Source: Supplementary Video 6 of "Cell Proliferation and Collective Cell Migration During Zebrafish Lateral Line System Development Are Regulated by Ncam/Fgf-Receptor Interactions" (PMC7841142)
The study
The authors knock down the two zebrafish paralogs of the neural cell adhesion molecule Ncam1 (Ncam1a and Ncam1b) with morpholinos and follow the posterior lateral line primordium (PrimI). In normal embryos this cell group travels along the horizontal myoseptum toward the tail tip, depositing proneuromasts, the precursors of sensory organs.

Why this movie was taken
It shows an embryo injected with morpholinos against both paralogs (label: ncam1b-ATG-Mo + ncam1a-5'UTR-Mo), for comparison with single knockdowns. The embryo is Tg(ClaudinB::lynGFP), anaesthetised and embedded in agarose; GFP is shown in grey. PrimI is labelled in the first frame. Single panel, 10x objective; the field of view differs between first and last frames. The methods give imaging from 28 hpf, every 15 min for 17 h, but the printed clock runs 00:00 to 24:00 (apparently hours:minutes). Scale bar 100 µm. The arrows in the last frame are not explained.

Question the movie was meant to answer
How do the primordium and any cell groups derived from it behave over time when both paralogs are knocked down?

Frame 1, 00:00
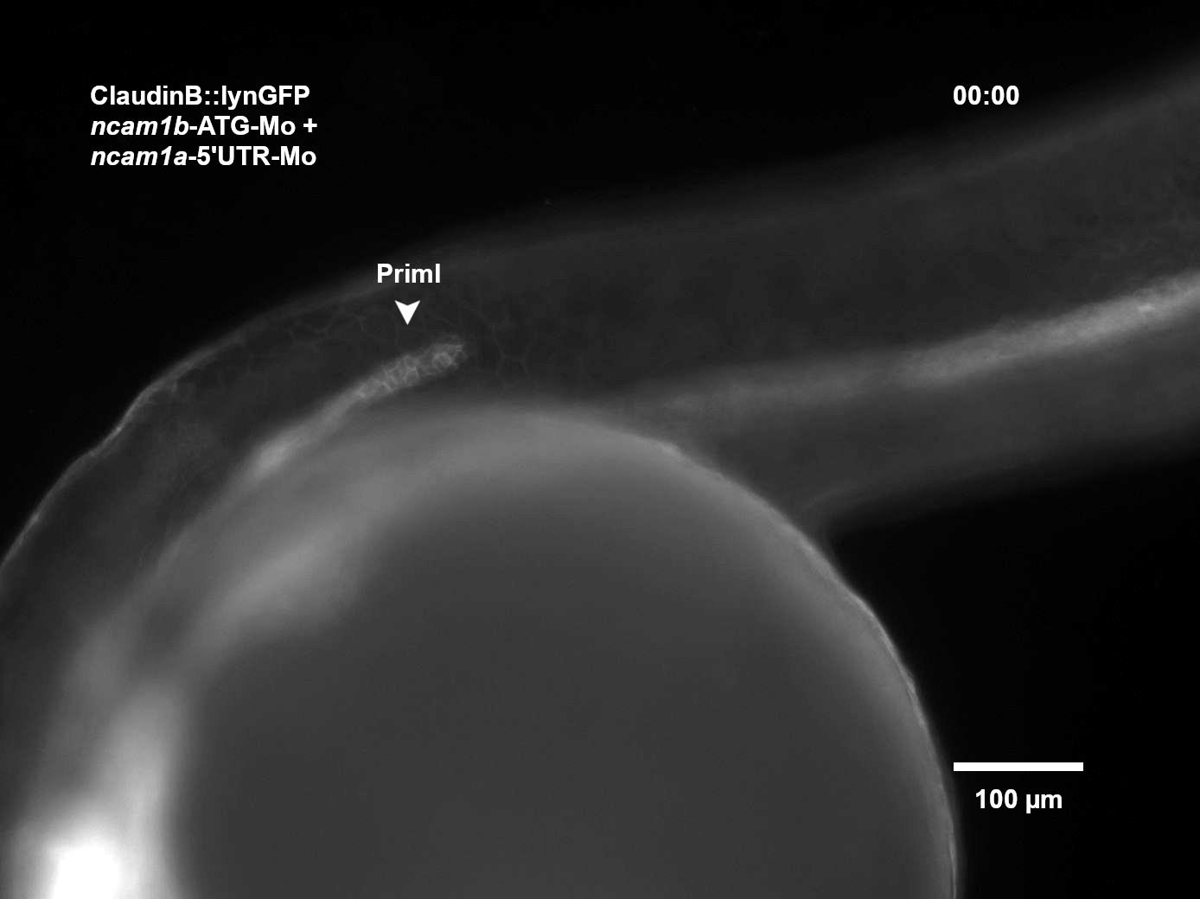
The posterior lateral line primordium (PrimI) is a migrating epithelial cluster, normally of around a hundred cells, that builds a row of mechanosensory organs along the flank. From other work, its cells express Cxcr4b and follow a stripe of Cxcl12a along the horizontal myoseptum, while rear Cxcr7b removes the ligand and keeps the cluster moving tailward. Wnt activity in the leading cells and Fgf signalling behind them organise rosettes, which slow at the rear and are left as proneuromasts. Ncam1 is a surface adhesion molecule that can also modulate Fgf receptors in other systems, so losing both paralogs could plausibly affect cohesion, rosette assembly, deposition or migration.

Here PrimI is still at the start of its route, beside the anterior trunk above the yolk. LynGFP marks its membranes, resolving cell outlines near the tailward tip of an elongated cluster about 200 µm long. Its rear third is a bright, blurred swelling joined to the front by a narrower neck, so the cells are already unevenly packed, though nothing has been left behind; rosettes cannot be counted. The flank ahead carries no cell group. The diffuse band farther along the trunk is probably the pronephric duct, which also expresses this reporter, rather than lateral line. Position alone cannot show delay; movement and deposition must be followed.

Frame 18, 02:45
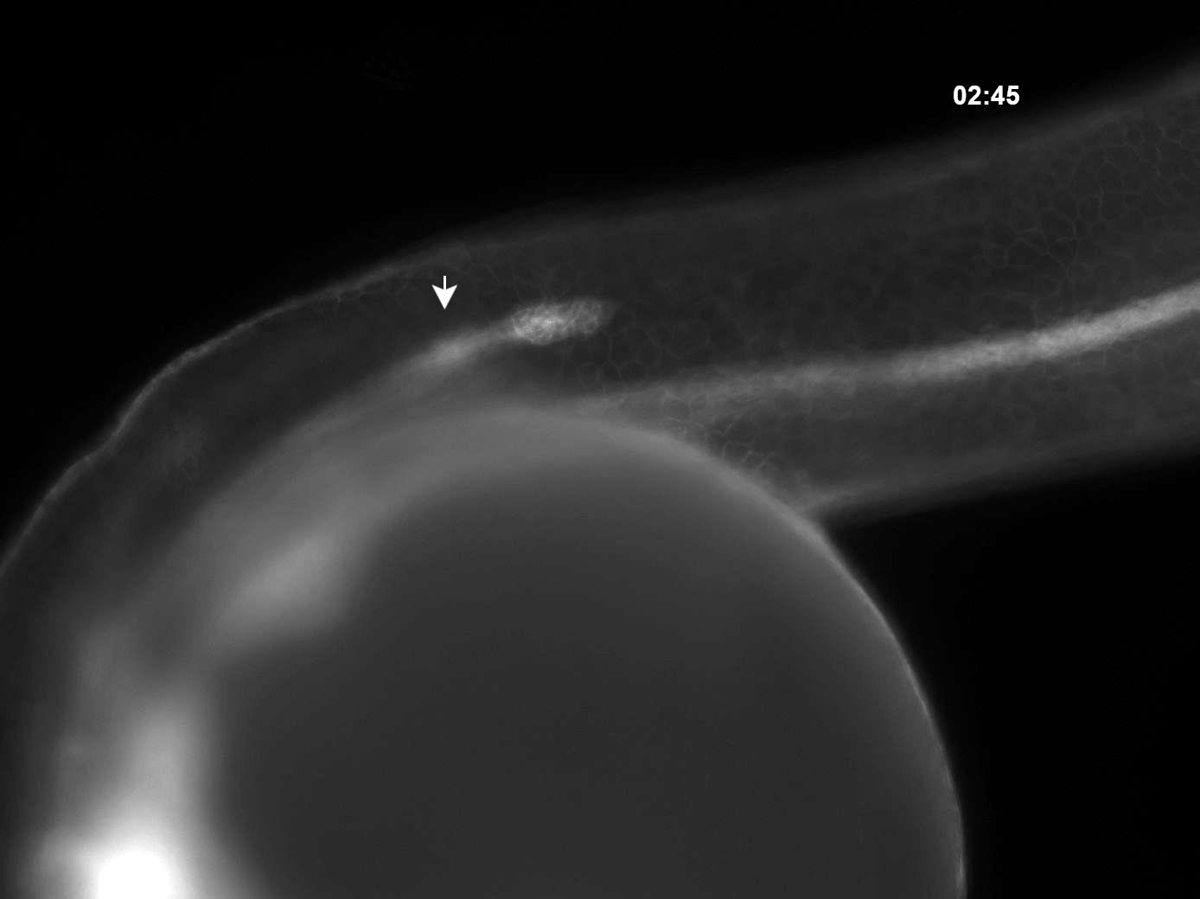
PrimI is migrating tailward, and its rear is beginning to separate as the first proneuromast, so double knockdown has blocked neither process at this stage. The tip hardly advances during the first 45 minutes while the rear swelling travels on and closes up behind it, shortening the cluster. It then moves off unevenly, ending about 120 µm farther on, roughly 43 µm/h overall. A control-morpholino primordium of the same series, filmed from a similar level, covers about 165 µm in the same clock time. Most of the shortfall comes from the initial stall; once moving, this primordium nearly keeps the control's pace.

At 02:00 the cluster is continuous. By 02:30 a waist separates a compact front, about 80 µm long, from a blurred rear group that the authors mark as proneuromast deposition. A thin bridge persists at 02:45 and the rear group is still creeping tailward, so detachment is incomplete. Probably its cells have slowed as they mature, while the front keeps following chemokine and stretches the link. Whether the gap keeps widening will test whether this is true deposition.

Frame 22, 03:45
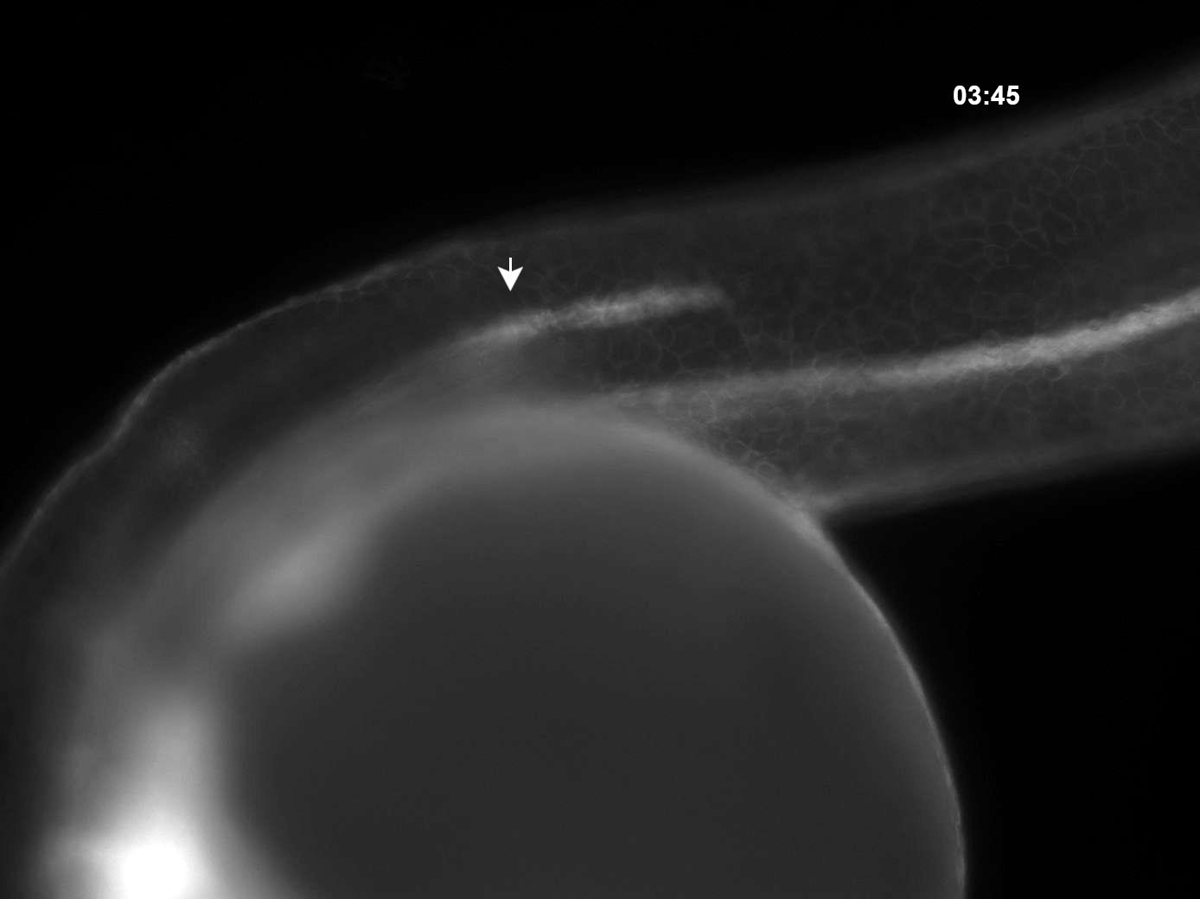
The rear group has not been left behind: it keeps migrating tailward and its gap to PrimI narrows again, so this first proneuromast is not yet being parked. The group moves roughly 50 µm over the hour, with no stop, while the PrimI tip advances about 85 µm, faster than before though slowing briefly between 03:15 and 03:30. The front cluster lengthens and thins, its trailing edge lagging its tip. The rear cells therefore catch that edge, and by 03:45 only a short, slender link lies between the two, blurred enough to look continuous.

Movement after the first separation is not abnormal in itself. In the control-morpholino embryo of this series the first group also glides tailward for hours, but there the gap behind PrimI opens steadily and stays open. What differs here is that the gap closes. The rear cells probably remain motile and chemokine-responsive, or are towed through residual junctions, which would fit incomplete rosette maturation. Cells of an unstable first neuromast also rejoin the primordium in sox2/sox3-depleted embryos (PMC12190404), so the behaviour is not specific to Ncam1 loss. Changing focus along the curved flank may blur the link, but not the group's steady displacement.

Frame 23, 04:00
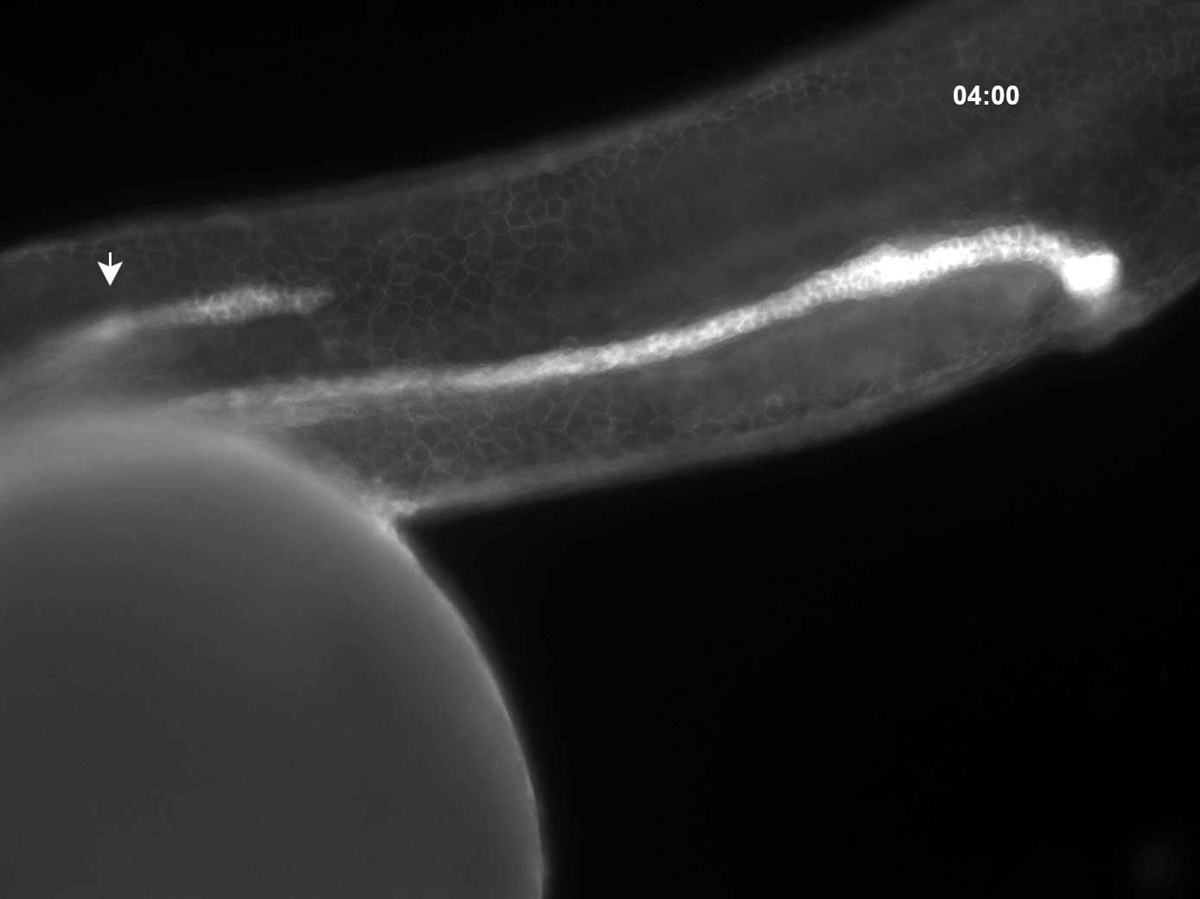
PrimI keeps migrating tailward at a modest pace. The field was moved toward the tail, so most of the apparent change is not biological: measured against the notch where the yolk ball meets its extension, the tip has gained only about 15 µm, and the rear cells have crept forward by a similar small amount. Nothing has yet been parked.

With sharper focus the strand resolves again into a small rear knot joined by a thin bridge to a broader front of roughly 120 µm, in which membranes are better resolved. The link therefore narrowed without rear and front truly fusing. Rear cells that lag but remain attached fit deposition that is delayed or incomplete. In the control-morpholino embryo the first group is by this clock time already well behind PrimI, with a stretched strand between them.

The wider trunk band now traces continuously to the cloaca, confirming it as pronephric duct. The myoseptum ahead, as far as the cloacal level, carries no proneuromasts, so PrimI still has most of its route to travel.

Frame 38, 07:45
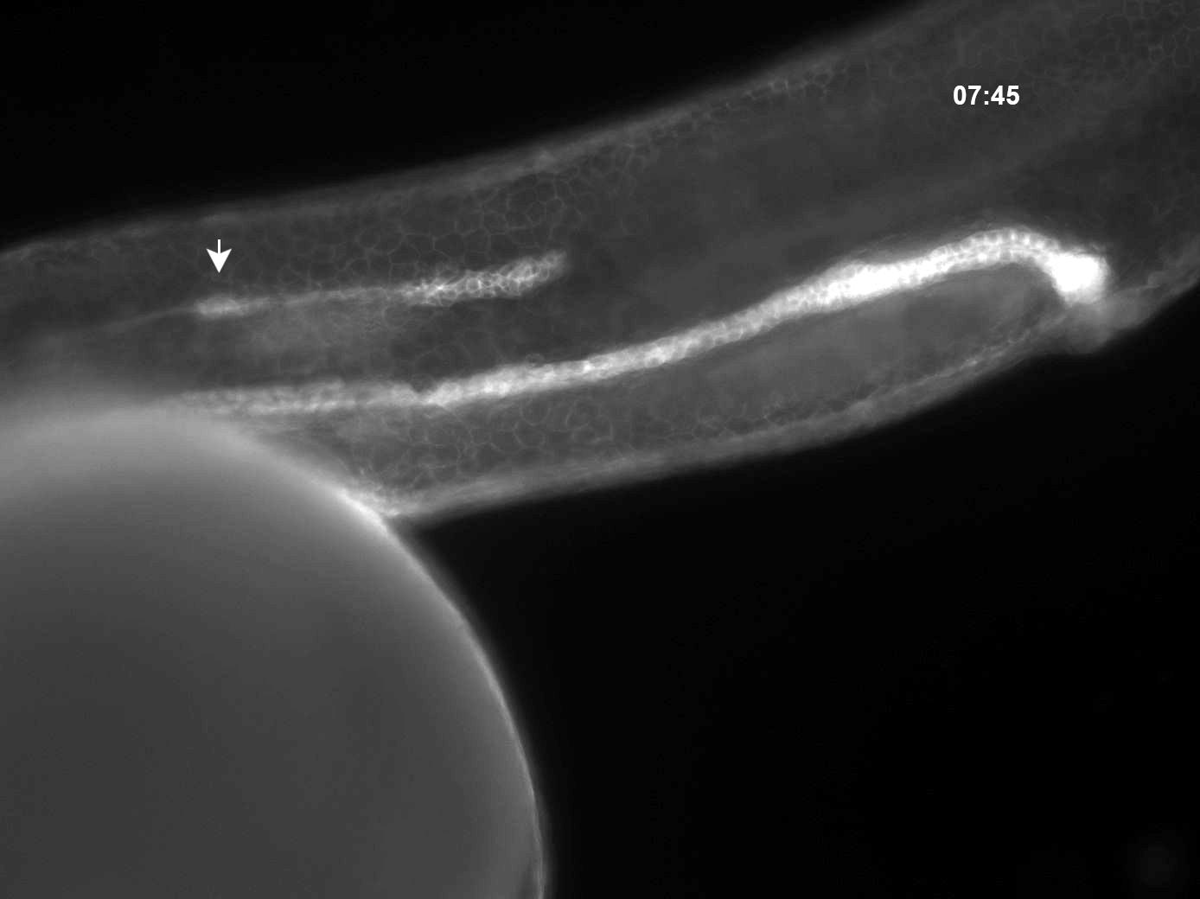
PrimI finally begins to pull away from its rear group, so the first deposition is under way but not finished. Until 06:00 the tip gains only about 50 µm and the front cluster rounds up, losing about a third of its length, while the rear group travels slightly farther than the tip and closes part of the gap. By 06:30 leading cells have re-extended as a narrow point and the body has followed, so the tip covers roughly 90 µm between 06:30 and 07:45, over 70 µm/h. In that time the rear group moves only about 15 µm against the yolk, or 25 µm against the flank skin, which is itself shifting headward. It slows rather than stops, and sharpens into a small knot tethered by a lengthening, thinning strand, probably of future interneuromast cells.

Deposition therefore looks delayed rather than failed: in the control-morpholino embryo, starting from a similar level, the first group separates lastingly before 02:00. The stall suggests leading cells lost traction or polarity temporarily, possibly through altered adhesion or chemokine response; the movie cannot say which. The small knot has few visible cells, so rosette maturation remains unproven.

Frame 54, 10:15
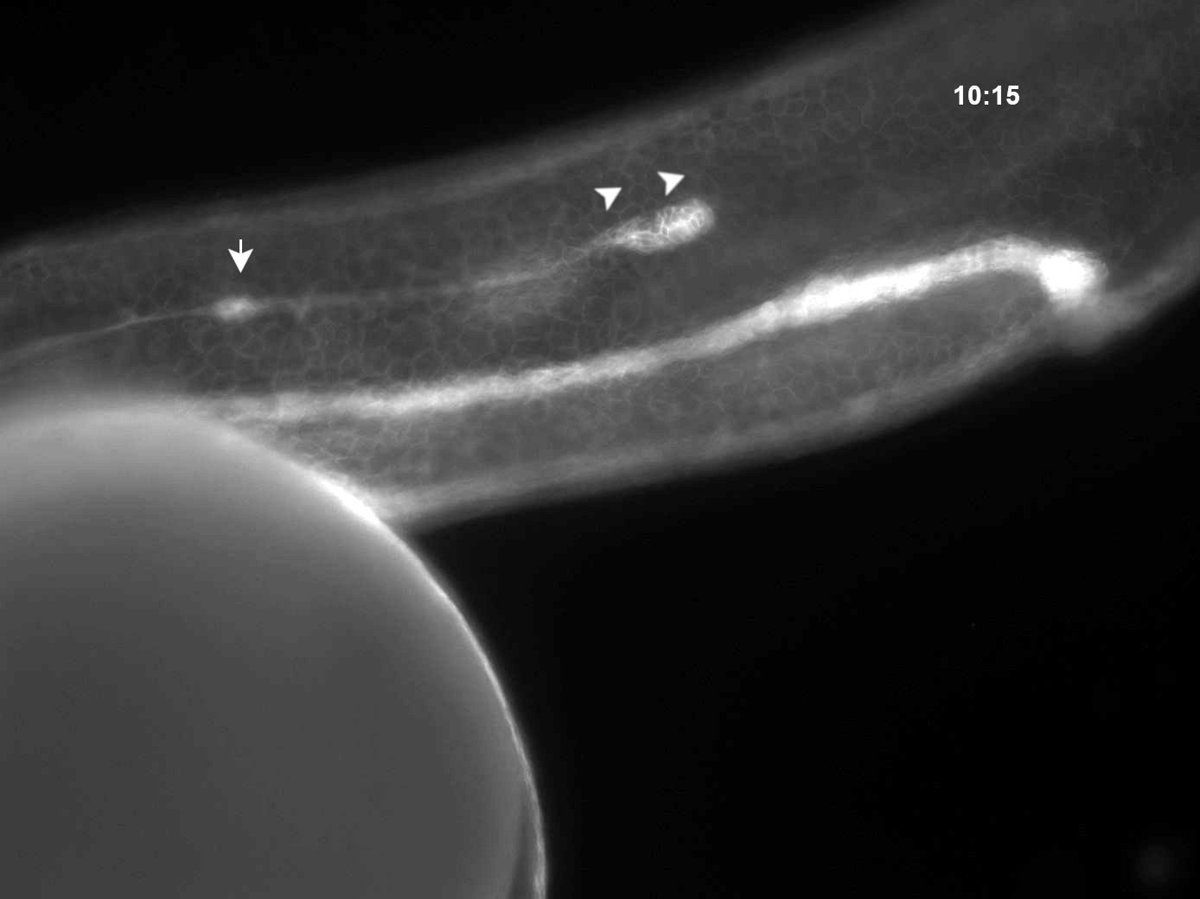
PrimI now moves in pulses and bends dorsally out of line with its trail, while its first deposited group comes to rest. The rear knot travels another 20–25 µm until about 08:30, then holds its place against the surrounding flank skin, so it is a true deposited group only from this point. A thin strand still links it to PrimI. In the control-morpholino embryo the first group glides similarly but settles by about 05:00.

The front gains about 50 µm by 08:30 and turns blunt; at 08:45, where the authors mark it as leaving the horizontal myoseptum, it angles upward. The trunk also curves here and the myoseptum is unlabelled, so the size of the departure is uncertain. After narrowing again at 09:00, the tip advances to 09:45, then almost stops. The body shortens by roughly a third overall, ending blunt, and the authors mark compression. Stalling and rounding are not peculiar to the knockdown: the control primordium also does so once, then carries on straight. The bend off the path is the abnormal part, perhaps from weakened grip or chemokine guidance among leading cells; a local Cxcl12a gap would look similar.

The defocused glow travelling tailward below is probably the opposite flank's primordium. No second proneuromast has separated.

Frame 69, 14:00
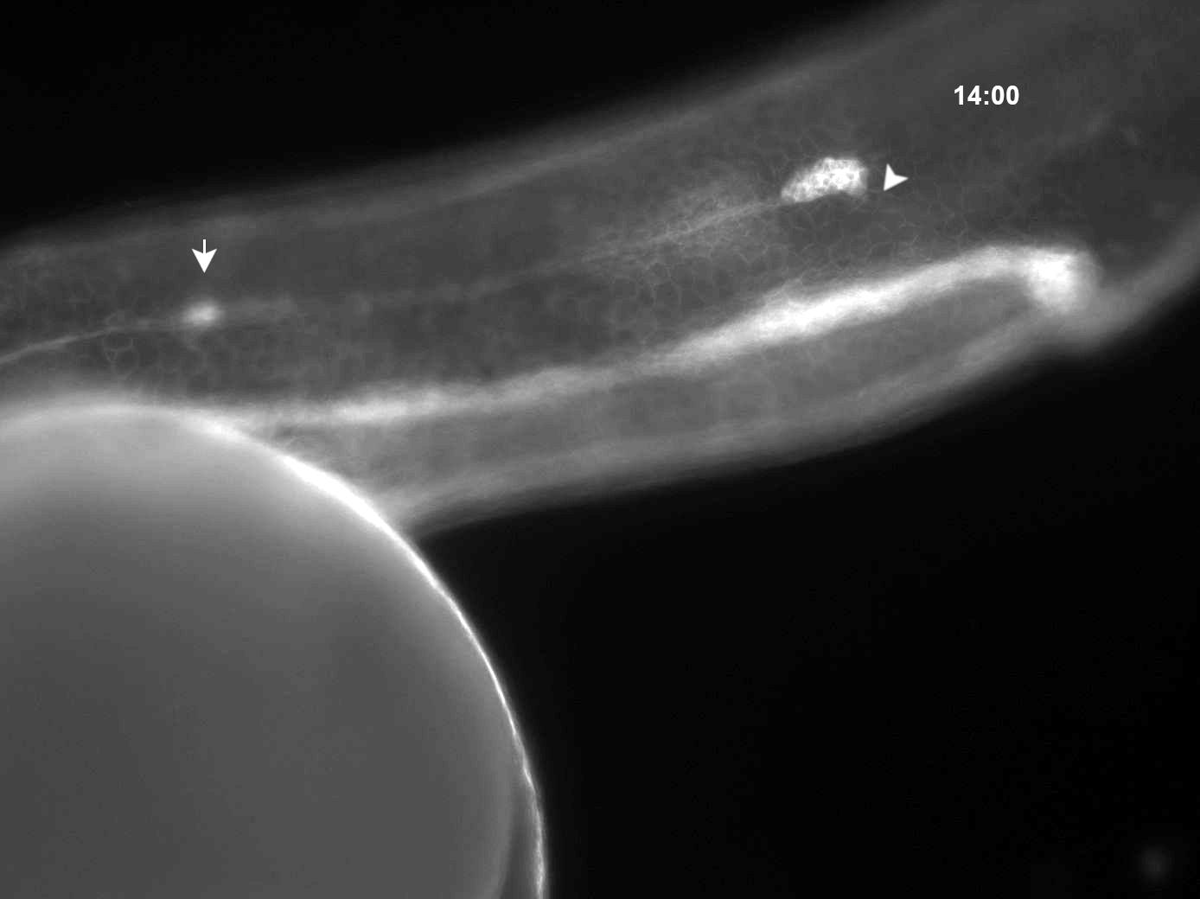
PrimI stalls, re-polarises and surges again, so the double knockdown has left its motility intact but not its steady direction. Around 10:30–10:45 its front curls ventrally, and until 12:00 the tip gains only about 30 µm while the cluster becomes short and wide. At 11:45, where the authors mark tumbling, the front ends in blunt dorsal and ventral corners, as if leading cells were exploring different directions. By 12:45 one narrow dorsal point leads and the body has stretched behind it, advancing roughly 70 µm in 45 minutes. Followers then close up. At 13:45 the authors mark PrimI leaving the horizontal myoseptum a second time, now with the front dipping ventrally, and by 14:00 it is short and arched over that ventral front.

Probably competing leaders cancel traction until one wins. Weakened cell coupling or a patchy chemokine path could each cause this. The defocused glow, if it is the opposite primordium, keeps advancing, which argues against a whole-embryo arrest.

The first deposited knot stays small and compact. Its slight headward shift against the yolk is shared by the skin beside it, so the flank is moving rather than the knot. Only a thin strand trails PrimI, and no second proneuromast has separated.

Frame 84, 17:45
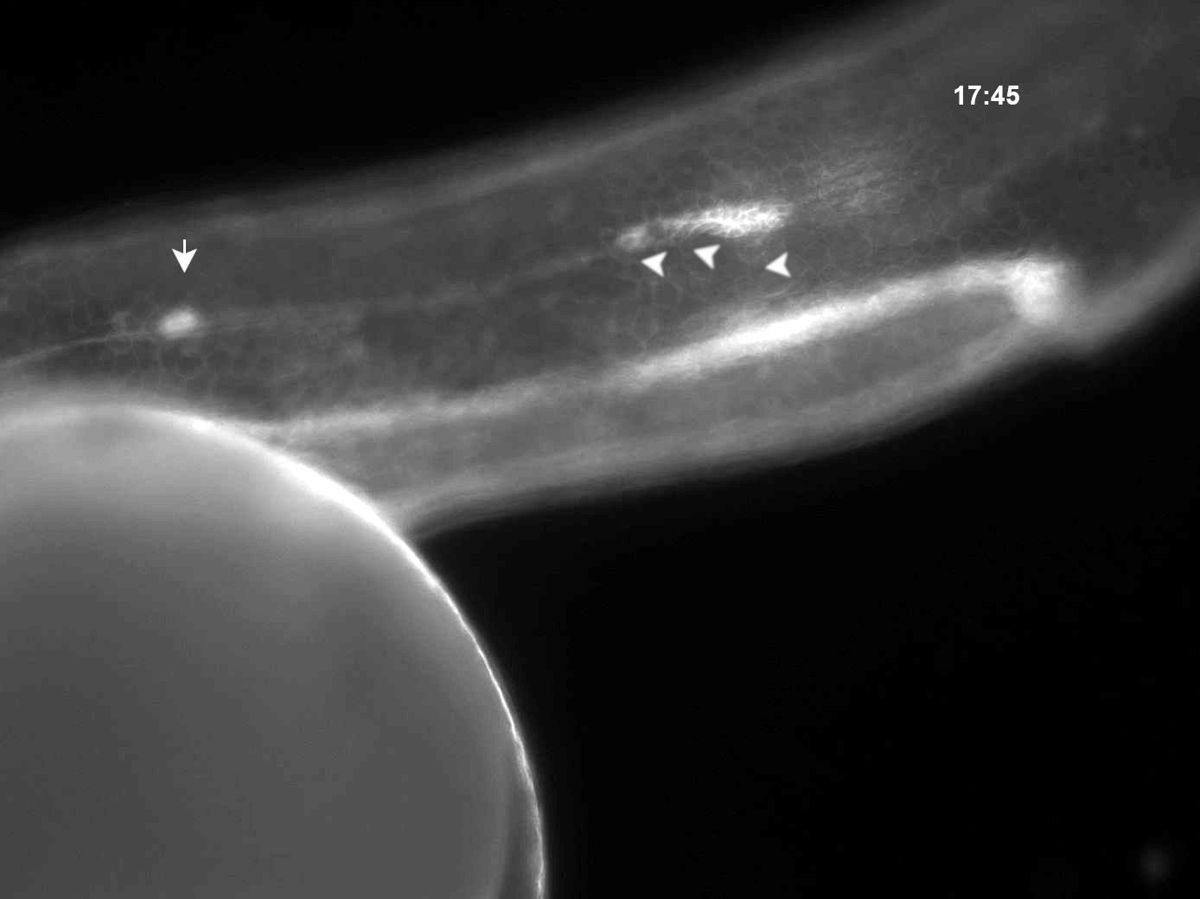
PrimI reverses and migrates back toward the head along its own trail. From 14:15 its front hooks ventrally and curls back under the body, until by about 15:15 the cluster is a ball roughly 40 µm long. At 15:45–16:00 it re-extends from the ventral, headward side of this ball along the old strand, then drifts headward until 17:00. By 17:45 it has stretched to roughly twice its 14:00 length. Its headward end, a small narrow lobe, has run ahead of the body at about 100 µm/h since 17:00. The cloaca and first knot also shift slightly headward through trunk movement, but far less than PrimI.

Motility therefore survives while tailward direction is lost. In other work, a primordium meeting an interrupted Cxcl12a trail sometimes doubles upon itself in a U-turn, its leading region staying in front as it runs back toward the head (PMC1847803). The ventral curl before the reversal fits such a turn by the original leaders. Without cell tracking, rear cells becoming leaders inside the ball cannot be excluded.

The defocused glow, probably the opposite primordium, passes PrimI tailward, again favouring a local failure. The knot stays compact. The headward lobe should not yet be counted as a second proneuromast, since it is moving and still joined.

